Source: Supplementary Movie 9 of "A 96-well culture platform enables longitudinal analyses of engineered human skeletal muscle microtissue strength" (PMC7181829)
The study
The authors grow small three-dimensional muscle tissues (hMMTs) from primary human myogenic progenitor cells in a hydrogel, each held between two flexible posts in a well of a silicone plate, and measure calcium signals and contractile force in the wells.

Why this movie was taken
It is part of the tests of how the tissues handle calcium when stimulated. The muscle cells carry the calcium sensor GCaMP6f under the muscle-specific MHCK7 promoter (green, brighter when calcium rises). The tissues are at Day 14 of differentiation and were pre-treated with d-tubocurarine (25 µM), a compound that acts on acetylcholine receptors. The file is a series of three epifluorescence videos, with text cards on black. The stimuli used are electrical pulses at 0.5 Hz, electrical pulses at 20 Hz, and acetylcholine (2 mM) added to the well; the order of the clips should be read from the cards. According to the methods, calcium movies were recorded with a 4X objective at 11 frames per second, at 37 °C; playback is sped up 3 times. No scale bar or clock is known.

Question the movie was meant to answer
After d-tubocurarine, does the calcium signal of the tissue change with each kind of stimulus, and if so how, when and where?

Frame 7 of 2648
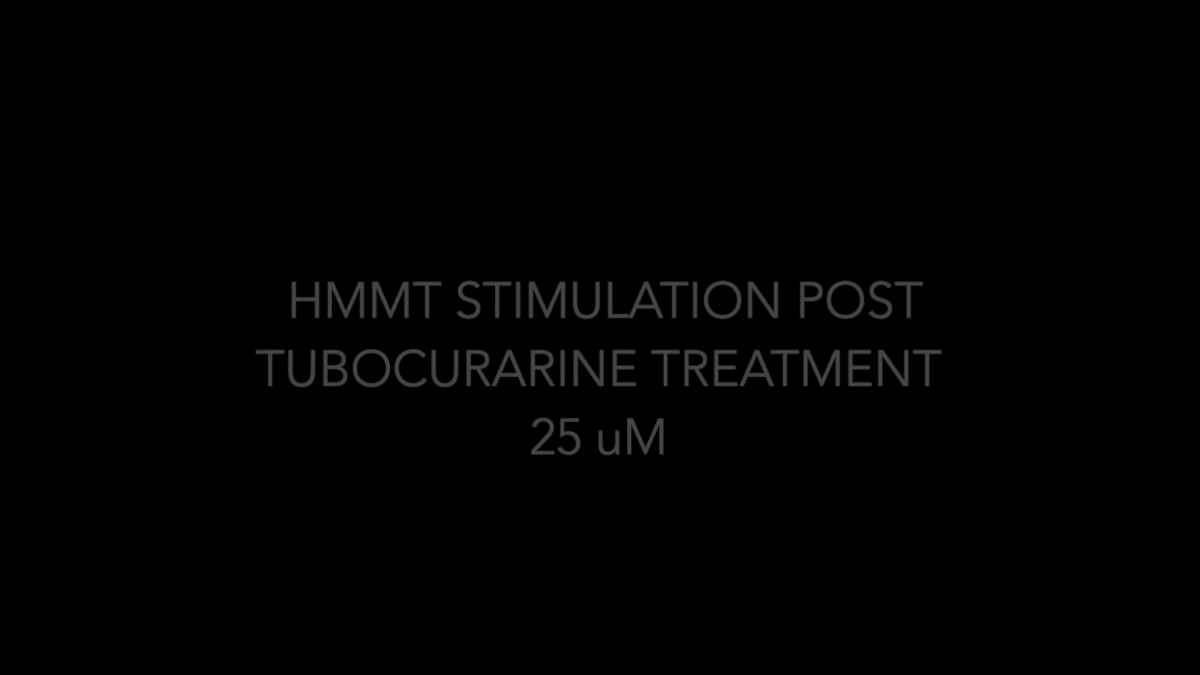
The system is a strip of human skeletal muscle without motor neurons: multinucleated myotubes, fused from myogenic progenitors and held in line between two flexible posts. In skeletal muscle, an action potential runs along the sarcolemma and into the T-tubules, where the voltage sensor Cav1.1 opens RyR1 and the sarcoplasmic reticulum releases calcium. The calcium frees the myofilaments to contract, and SERCA then pumps it back. GCaMP6f, driven by the MHCK7 promoter, reports that cytosolic calcium in the muscle cells.

The experiment probes two ways into this pathway. Acetylcholine must open nicotinic receptors to depolarise the membrane, and d-tubocurarine competes for that binding site. Field pulses can depolarise the sarcolemma directly, so they should bypass the block: separate transients are expected at 0.5 Hz, and summed, sustained calcium at 20 Hz. Because the block is competitive, 2 mM acetylcholine against 25 µM drug might overcome part of it, so silence is not guaranteed.

The tissue's state cannot be judged yet. This frame is only a title card, stating that the hMMTs are stimulated after 25 µM tubocurarine. It shows no cells, resting calcium or response, and does not yet say which stimulus comes first.

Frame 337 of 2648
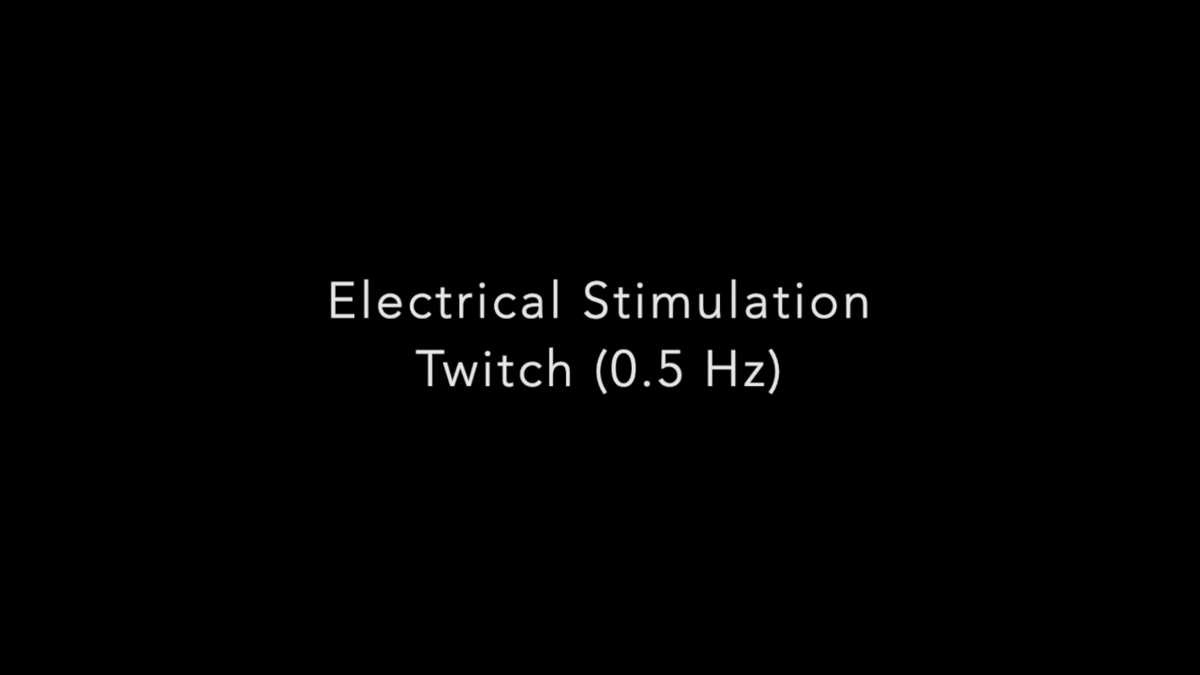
The muscle tissue has still not been shown, so its resting calcium and its response to the drug remain unknown. The new card says only that the first test is electrical twitch stimulation at 0.5 Hz.

This order makes the first clip a control for the machinery downstream of the acetylcholine receptor. If the myotubes answer the pulses while d-tubocurarine is present, their sarcolemma can still be excited and their calcium stores can still release, so a weak acetylcholine response later would point to the receptor.

At 0.5 Hz the pulses are 2 s apart in real time, or about 0.7 s at the 3-times playback. In skeletal muscle, SERCA usually clears a single release well within 2 s, and GCaMP6f decays over a few hundred milliseconds. GCaMP6f should therefore probably flash along the myotubes and return to baseline before each new pulse.

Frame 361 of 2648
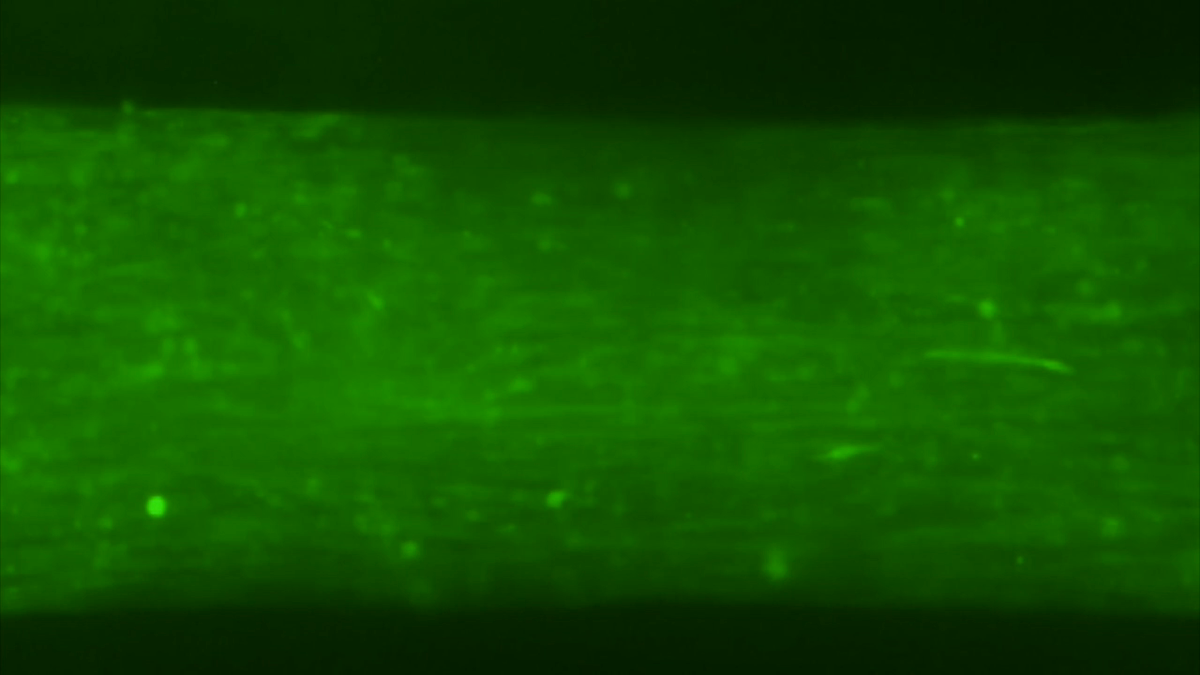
The muscle strip comes into view with its myotubes packed side by side and running lengthwise. That alignment fits tension between the two posts, which lie outside this view, and would let the fibres pull together along one axis. GCaMP6f gives a moderate, fairly even glow across the strip, so MHCK7-driven expression is widespread. The glow is blurred because epifluorescence sums many layers of myotubes.

A few cells stand out: bright round bodies and two short, thin, bright profiles. The thin ones may be small myotubes with more sensor or higher calcium. The round ones are probably unfused or damaged cells, where failing calcium control could keep GCaMP6f bright, although high expression or autofluorescence would look the same.

This is the first view of the tissue, so it cannot be called resting or responding yet. A pulse response should brighten many myotubes together, then fade, while permanently bright cells should change little.

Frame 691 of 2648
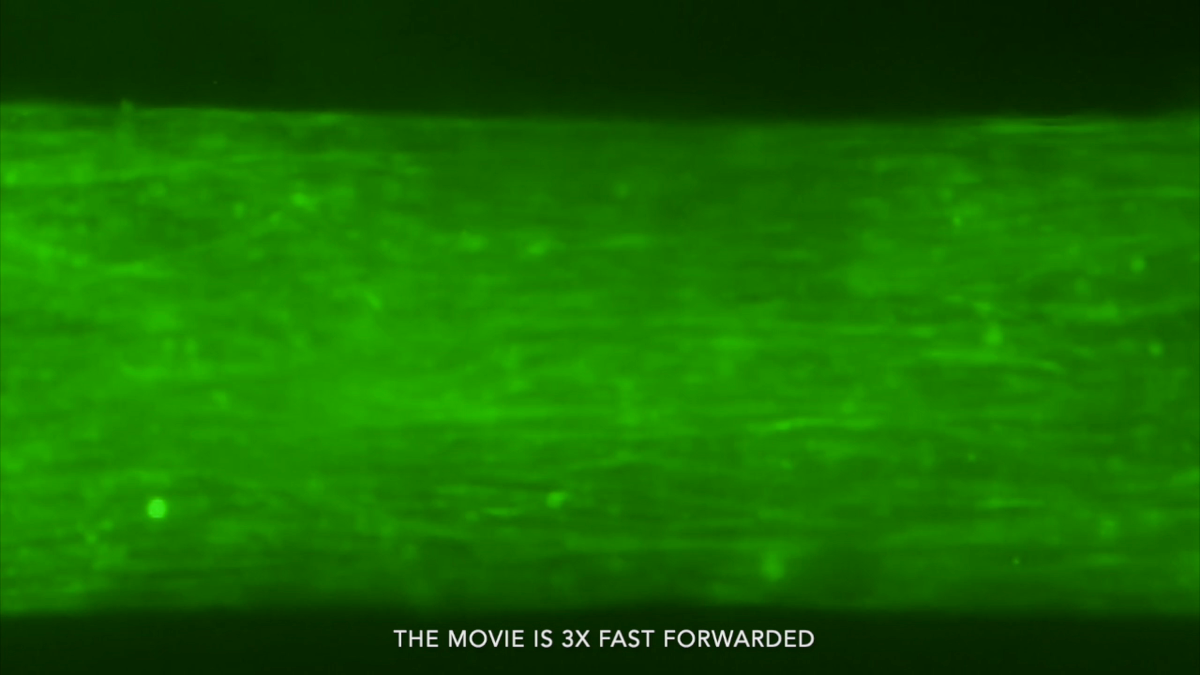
The myotubes release calcium together and clear it again once per pulse, despite d-tubocurarine. After a flat start, GCaMP6f rises and falls across the whole visible strip eight times, about 39 frames apart, which matches the 2 s spacing of 0.5 Hz pulses at this playback. Both ends of the strip brighten in step, so the field pulses probably excite many sarcolemmas at once, with RyR1 release followed by SERCA uptake. The sensor and stores therefore work, and a block at the acetylcholine receptor leaves this route open.

Recovery between pulses is incomplete: at each trough roughly a fifth of the rise remains above the starting glow, so the next release begins on residual calcium or on slow GCaMP6f decay. This weakens my expectation of a full return to baseline. The peaks stay similar after the first, with no clear run-down. The current frame catches the last fall partway.

One bright round cell changes little while the myotubes flash around it, supporting an unfused or damaged, unresponsive cell. Cells shift slightly with each bright phase and return, consistent with small twitches.

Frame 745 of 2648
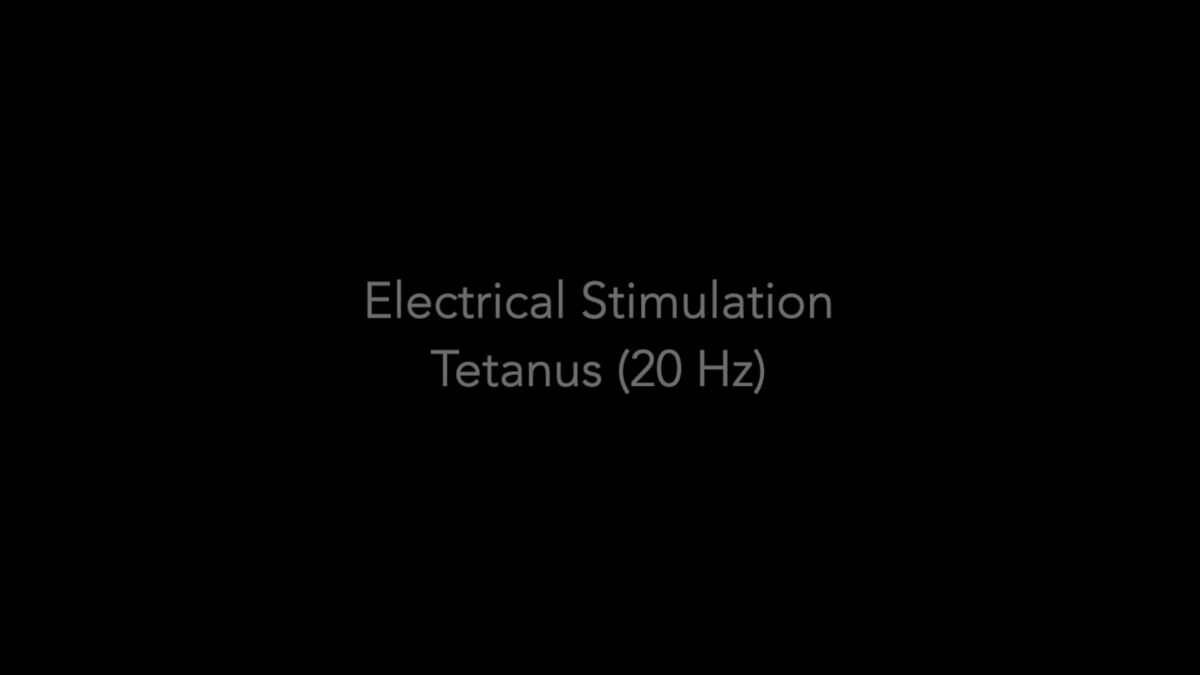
The myotubes finish clearing calcium and then stay quiet. GCaMP6f falls across the strip, quickly at first, then levels off almost at the glow seen before the first pulse, with no further tissue-wide surge. The next surge is missing although its usual interval has passed, so the pulses have probably stopped, letting SERCA pull cytosolic calcium down without a new release. Full recovery thus takes longer than the gap between pulses, which explains why the troughs during the train stayed raised.

Against this quiet background, a few small cells brighten on their own. One fades as another nearby lights up, while the myotubes around them stay dim. Such brief, unsynchronised signals are probably spontaneous calcium release in small or unfused muscle cells, rather than responses to the field. The persistently bright round cell remains unchanged.

The card now announces 20 Hz tetanus. With pulses only 50 ms apart, clearance should lag behind release, so GCaMP6f should hold a plateau rather than flash.

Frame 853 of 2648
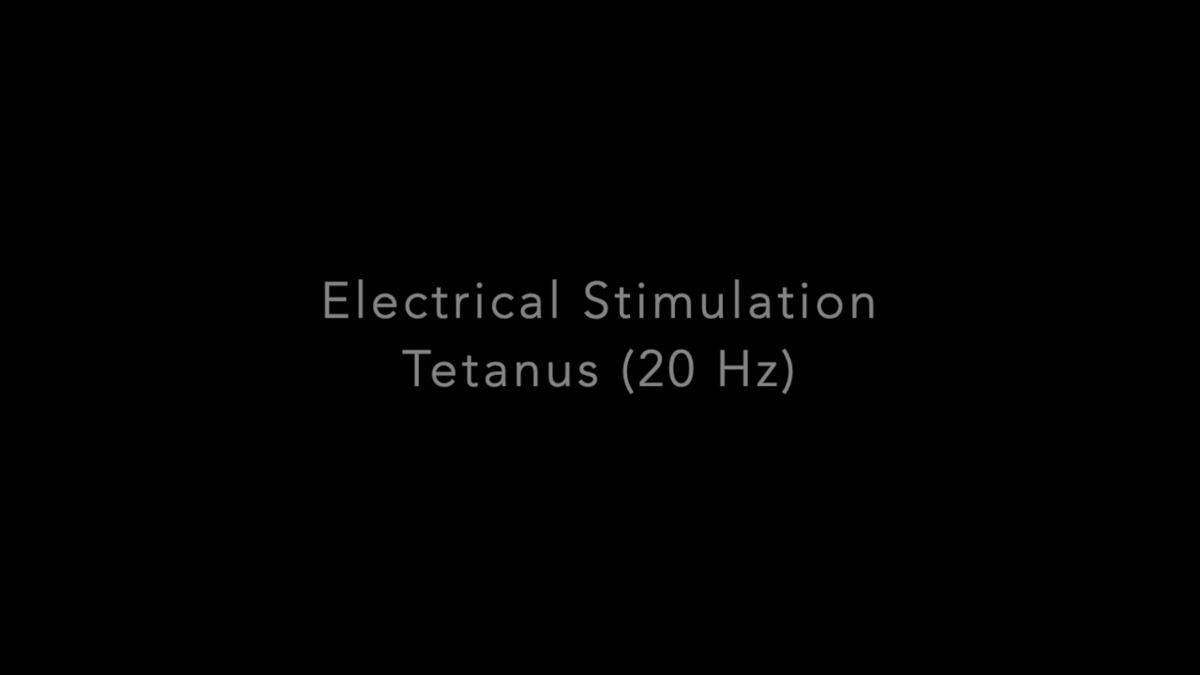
The muscle tissue is not shown during this interval, only the 20 Hz tetanus card, so there is no new evidence about its calcium. The last observed state remains quiet myotubes with a few small cells flickering on their own.

One limit matters for reading the next clip. The methods give 11 frames per second, but the twitch clip showed only about six new pictures per pulse interval, or roughly one every third of a second. About seven pulses of a 20 Hz train would fall between two such pictures, and GCaMP6f decay blurs them further. Even if RyR1 released calcium in separate puffs with each pulse, the movie would show a smooth signal. A plateau would therefore show that release outpaces SERCA uptake on average, but not that every pulse fired an action potential. The more informative features will be how quickly the myotubes brighten together, whether the signal holds or sags during the train, and how fast it falls afterwards.

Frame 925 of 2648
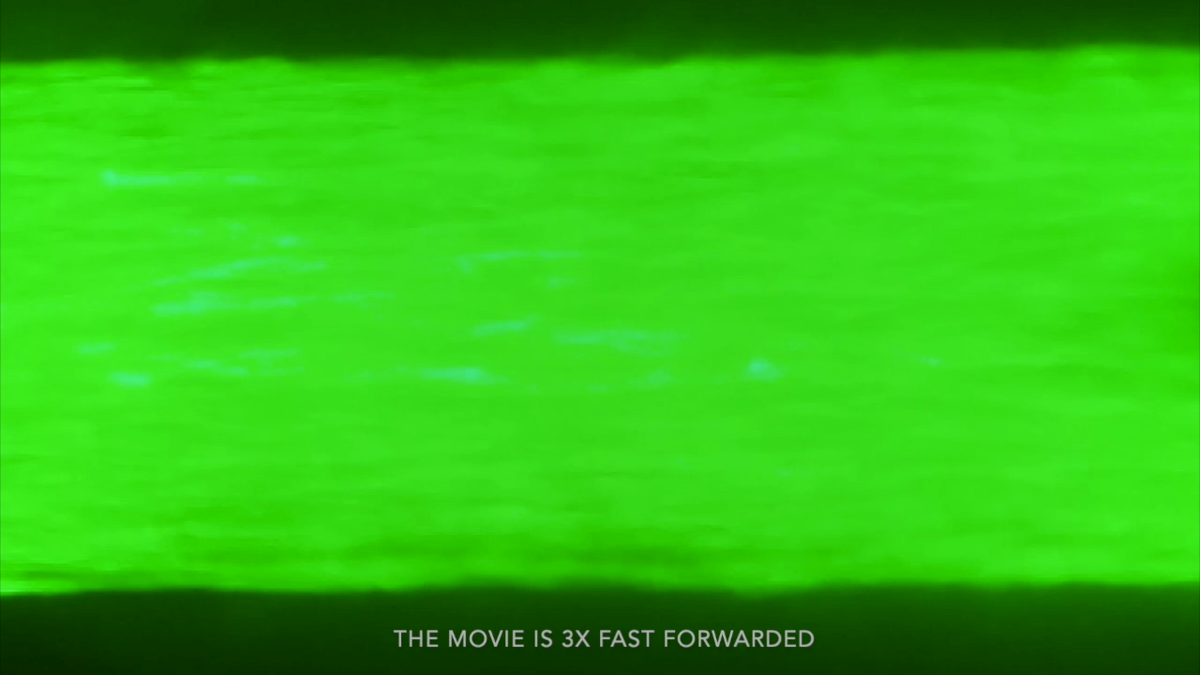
The myotubes now release calcium almost all at once. This clip shows a different region or tissue from the twitch clip, since its outline and its bright cells do not match. Its myotubes first sit quiet and dim, with only a few small cells flickering on their own, so the tissue starts from a settled baseline. GCaMP6f then jumps to intense brightness across the strip's full width within a picture or two. A rise this abrupt and uniform fits the 20 Hz train exciting all the sarcolemmas directly, with each RyR1 release adding to calcium that SERCA has not yet cleared. The d-tubocurarine does not prevent it.

The tissue also starts to contract: the fibre pattern at the two ends of the view begins to move inward and the margins bulge outward, as expected of muscle that keeps its volume while shortening. Glare from out-of-focus fibres also widens the edge, but cannot pull the ends together.

The brightest fibres saturate the recording, so peak calcium may be underestimated. A single bright view cannot yet show whether release is sustained.

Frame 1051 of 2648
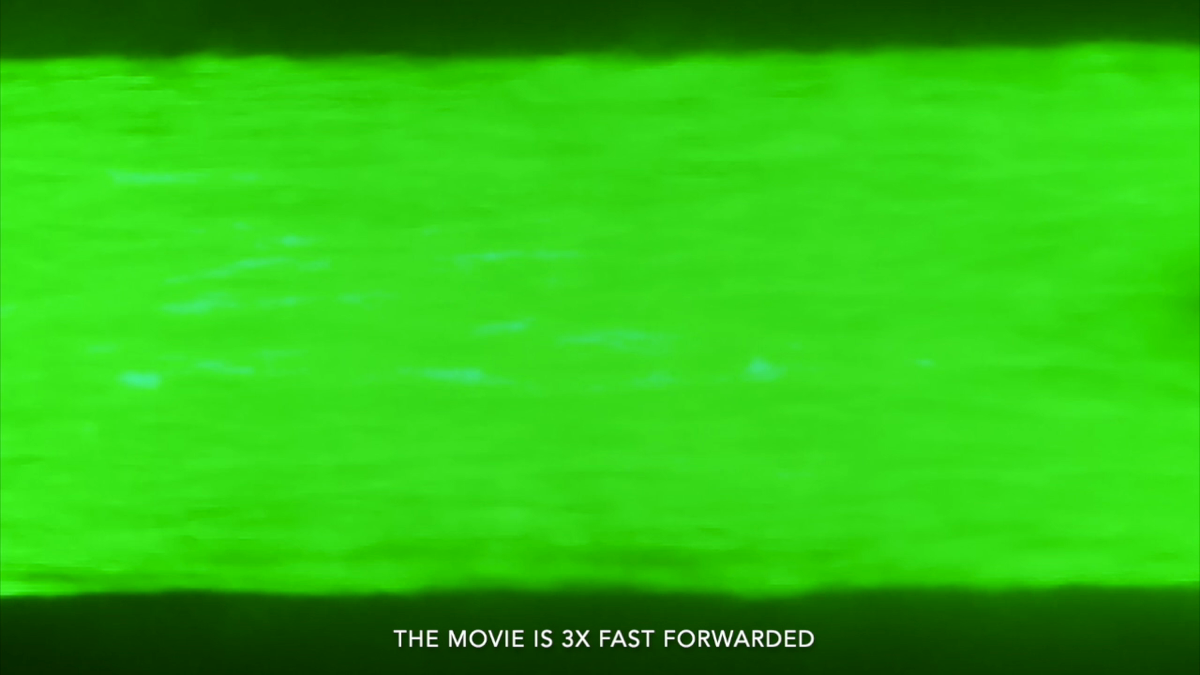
The myotubes hold calcium high during the train while the tissue shortens, clear it, then release it again across the whole strip. GCaMP6f climbs a little further and stays intense, consistent with 20 Hz release outpacing SERCA uptake. The most saturated patches shrink slightly, hinting at a small sag, though clipping could hide a larger one.

Contraction builds through this plateau: the fibres at the two ends of the view move toward each other by roughly 7-8% of the distance between them, while the margins widen. As GCaMP6f falls, the ends move back nearly in step with it, so the tissue relaxes as SERCA refills the stores. A dark patch at one end stands out during the fall, probably a weakly fluorescent region drawn inward. Neither glow nor length is quite back when the next train begins.

The current surge, probably a second train, nearly matches the first one's early brightness and lights many of the same fibres most strongly. The myotubes therefore remain excitable with releasable calcium after one tetanus, with d-tubocurarine present. Those fibres may simply carry more sensor or lie in thicker tissue.

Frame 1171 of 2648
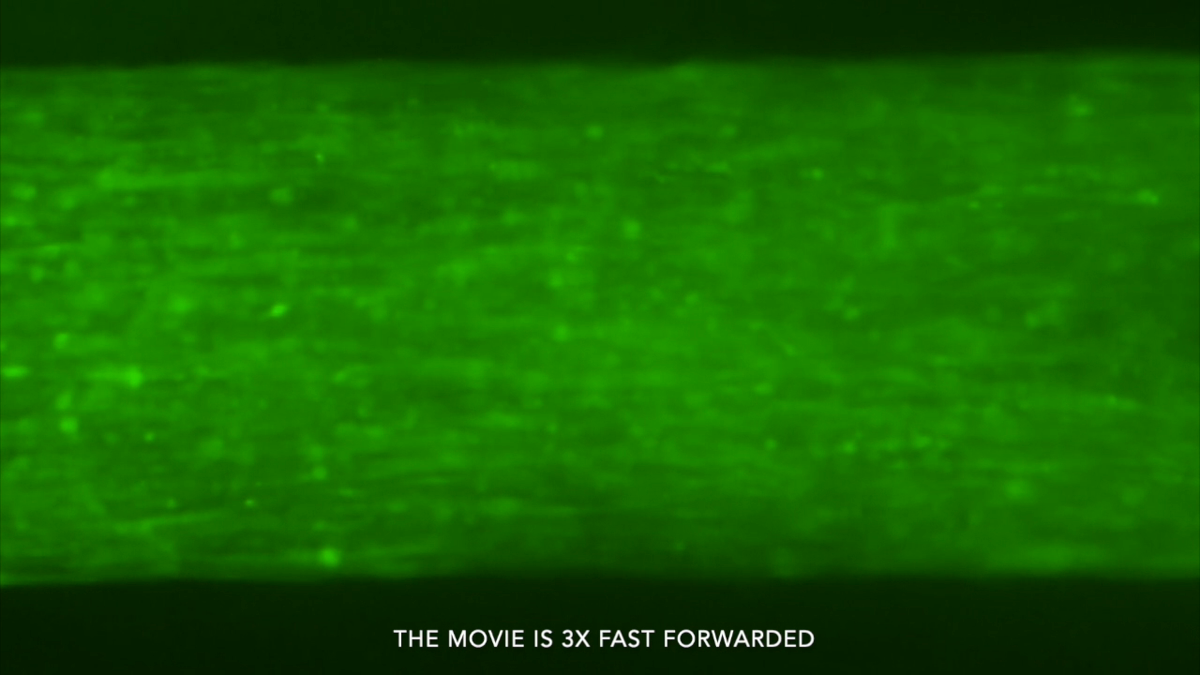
The myotubes repeat the whole cycle: calcium builds a little further, stays high, then clears across the strip. GCaMP6f intensifies after the first bright view, and the same fibres saturate most strongly. This supports a second 20 Hz train in which RyR1 release again outpaces SERCA uptake. The saturated patches shrink only slightly before the fall, so any sag is small, though clipping limits that judgement.

The decline is steep at first, then slows to a faint drift once single cells are sharp again. Release has probably stopped, leaving SERCA and cytosolic buffers to remove the remaining calcium, with sensor unbinding adding to the tail. The strip's edges draw inward as the signal drops and the dark patch at one end retreats, consistent with relaxation.

The stores refill well enough between trains to support another full-strip response, with no failure of direct excitation under d-tubocurarine. Yet this peak is slightly weaker: fewer fibres saturate, and the unclipped halo beside the strip rises about 8% less than in the first train. Mild store depletion, sensor bleaching or a slightly weaker contraction could cause that. A few small cells still flicker separately while the myotubes rest.

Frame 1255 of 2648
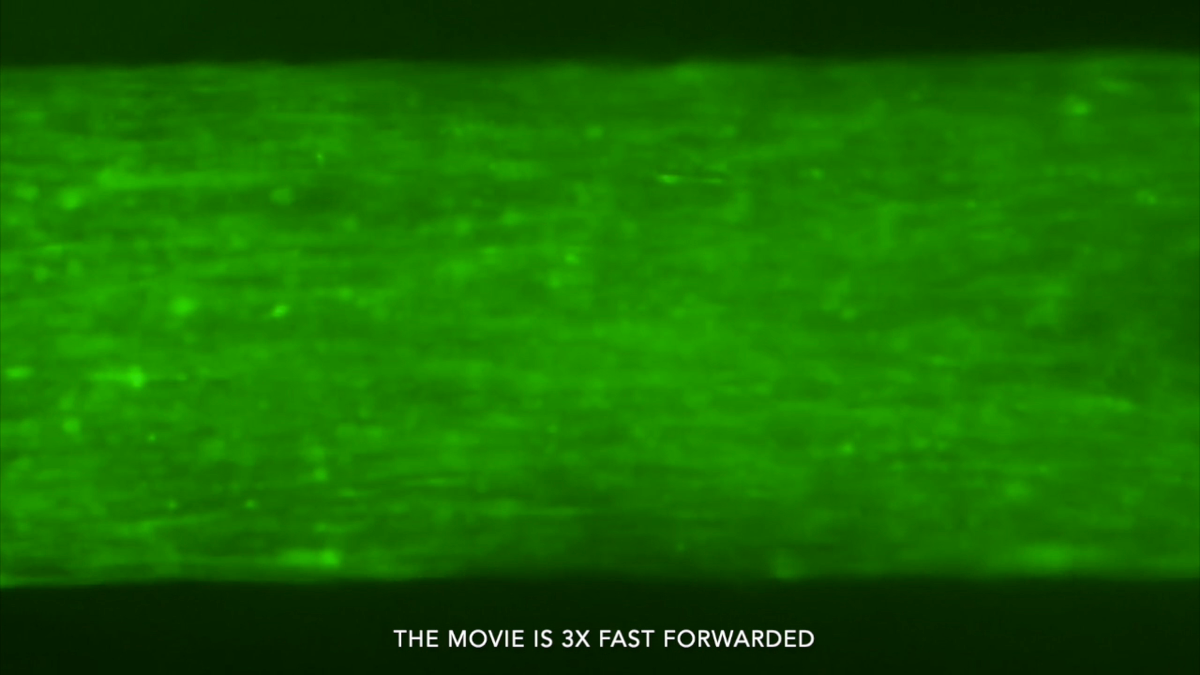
The myotubes go through a third cycle of release, hold and clearance, so neither their excitability nor their calcium stores fail with repeated tetanus under d-tubocurarine. GCaMP6f jumps across the full strip and then holds nearly steady, as expected when 20 Hz release balances SERCA uptake. The most saturated fibres lose their clipped patches just before the steep fall, which could be a small sag or the start of decay. Peak saturation and the halo beside the strip are again slightly lower than in the train before, so a mild run-down may be under way. At the current frame the fibres are still slightly brighter than before this train, so clearance is probably unfinished rather than resting calcium having risen.

The tissue contracts again: during the plateau the fibres at the two ends of the view draw together by about 7%, and the dark patch returns at one end. Both reverse as GCaMP6f falls, with no delay that these pictures can resolve, so cross-bridges probably let go as calcium drops. The patch looks most striking during the fall mainly because the glare around it has faded. One thin, small myotube profile now shines more strongly than before the train.

